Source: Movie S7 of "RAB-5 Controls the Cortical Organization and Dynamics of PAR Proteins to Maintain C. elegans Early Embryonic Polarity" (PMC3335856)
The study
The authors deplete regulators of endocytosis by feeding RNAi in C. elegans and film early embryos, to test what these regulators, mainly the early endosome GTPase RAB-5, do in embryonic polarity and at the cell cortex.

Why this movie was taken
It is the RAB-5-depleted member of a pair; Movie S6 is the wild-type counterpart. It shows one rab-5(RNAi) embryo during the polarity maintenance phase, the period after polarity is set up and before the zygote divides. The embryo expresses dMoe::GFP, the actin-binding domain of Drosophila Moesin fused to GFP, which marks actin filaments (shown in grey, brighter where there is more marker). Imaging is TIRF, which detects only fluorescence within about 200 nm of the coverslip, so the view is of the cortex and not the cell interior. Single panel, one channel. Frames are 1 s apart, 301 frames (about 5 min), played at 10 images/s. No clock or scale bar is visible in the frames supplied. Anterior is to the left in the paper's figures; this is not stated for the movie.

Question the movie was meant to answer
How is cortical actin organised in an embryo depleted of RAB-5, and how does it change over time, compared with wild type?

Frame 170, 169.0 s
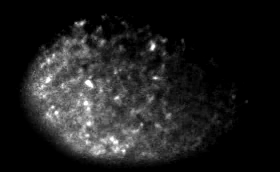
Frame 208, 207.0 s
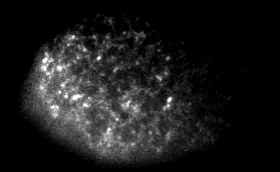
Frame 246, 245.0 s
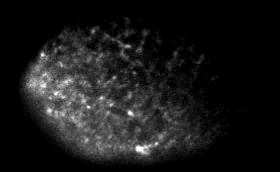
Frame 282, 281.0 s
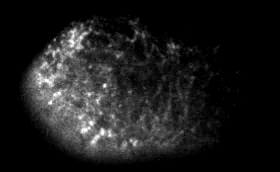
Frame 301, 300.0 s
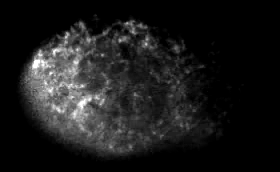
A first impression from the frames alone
One-sided notch in the cell outline beside a rounded actin-poor area with a sharp edge. Seen: by 300 s the outline of the upstream flank dips inward, lined by a bright actin strand. Just inside it lies a rounded actin-poor area with an abrupt border against the dense polar network. The notch is nearer the anterior-side pole than the expected division plane and than the transverse strands seen at 281 s, so a normal early furrow is not the obvious reading. Inference: it could be the base of an anterior bleb or bulge, a tear between flowing and lagging cortex, cortex lifted from the coverslip, or a misplaced one-sided ingression.

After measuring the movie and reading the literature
Edge notch is probably a moving actin gap
In the last eight seconds the actin outline of this one worm embryo dips inward beside a rounded dim patch; both move at about the speed of a late sideways sweep of the cortex, and equally deep dips come and go earlier, so the dip is more likely a passing gap in the actin layer than the start of a cleft, though no membrane marker was filmed to prove it.

The deciding tests cannot be run: there is no membrane, myosin or spindle marker, and the movie ends while the notch is deepening. What follows concerns one event in one embryo.

The dip is real. Over the last six frames the actin outline of the upper flank, a third of the way from the left pole, deepens from about 7 to 19 pixels at a low threshold. Inside it lies a rounded patch about 25 pixels wide, much dimmer than the polar network but brighter than the posterior-side cortex. Its border is curved and ignores the codec grid. The last two frames are blocky near-duplicates, so their crispness should be discounted.

The outline is the edge of actin within TIRF reach, not the membrane, and it dips often: 31 of the first 290 frames are as deep at this very place, 128 of 301 anywhere on the flank, and wild-type S6 has similar dips. About 30 seconds earlier an actin-poor bay with a bright inner strand lay on the same flank, with thin signal outside it, and then filled.

What is new late is motion. After about frame 250 the interior cortex moves one way across the short axis, reaching 1.3-2.0 pixels per second. Flow at the notch is 1.39 (1.13-1.66); 15 of 20 fits to the notch floor fall between 0.79 and 1.96, and 5 of 20 do not move with it. I read both features as actin gaps carried in from the flank, at about 65%.

Several results weaken this. Three of four earlier dip windows had almost no flow, so dips do not need it. The shoulder outlines stay put or move outward while their texture moves inward, and part of the deepening is shoulder growth. A furrow drawing cortex inward could show the same speed. Lift-off (20%) fits the flow-free dips as well, a healing bleb could explain the patch, and a furrow is unlikely (8%) mainly by position and because similar dips vanished.

The cause of the sweep is inferred. Compressed zygotes rotate their cortex at cytokinesis, with an actomyosin front crossing the flat face and linear links rupturing; this mount may compress the embryo. However, a rab-5(RNAi) establishment-phase movie, S4, also drifts laterally at its end, so stage and genotype remain open.

The source paper counts low-actin regions, more frequent and longer-lived without RAB-5 yet present in all backgrounds. It does not discuss the notch or sweep in what I read. The residue is modest: low-actin regions scored late may be transported in as well as formed in place.

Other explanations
1) Local lift-off of cortex from the coverslip, out of TIRF range: about 20% for the notch. TIRF alone cannot separate it from actin loss, and flow-free earlier dips fit it equally well. The diffuse signal inside the patch argues against full lift-off there. It may coexist with the gap.

2) Healing bleb or bulge: about 10-15% for the patch. For: round, abrupt border, centre brightening late (47 at frame 295 to about 70-80 at 298-301), polar blebbing reported during such flow. Against: no expansion demonstrated, no protrusion visible en face, and the brightening may be bright cortex moving in.

3) Early or misplaced one-sided furrow: about 8%. Unilateral furrowing is normal in this zygote, and static shoulders with a moving floor are compatible. Against: it lies at a third of the length, equally deep dips came and went, and the bay 30 s before filled.

4) Codec or threshold artefact: about 3% for existence; it affects the crispness of frames 300-301.

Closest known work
PMC6803361 (Singh 2019; opened) is the nearest. Same: coherent rotational cortical flow in compressed zygotes at cytokinesis, an actomyosin front entering the flat face from bulging sides, rupture of linear myosin links, polar blebbing. Differs: not rab-5, mostly NMY-2, not TIRF, no outline notch described in the passages read. What is left as new: only that, in one rab-5(RNAi) embryo, a rounded actin-poor patch and outline dip travel with such a sweep.

PMC3335856 (source; opened). Same movie, marker and low-actin regions; no flow or outline analysis.

PMC12013513 (anillin, unilateral furrowing; opened). Normal one-sided furrow and compression-induced rotation; differs because the ring is equatorial.

PMC5117871 and PMC4269833: abstracts only, not opened.

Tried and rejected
Codec origin of the sharp edge: rejected. Notch as uniquely deep: rejected by whole-movie and S6 measures. Patch area by box-limited threshold: leaked into posterior cortex, not used. Hull-based depth: dominated by the posterior step, replaced by local chords. Flow as the general cause of dips: rejected, since 3 of 4 earlier dip windows have almost no flow. 'Sweep absent from all other movies': withdrawn, because S4 shows late drift of 0.8-1.5 px/s. Saturation: 0.1% of pixels. Searches on endocytosis loss and cortical gaps gave only the source paper as relevant.

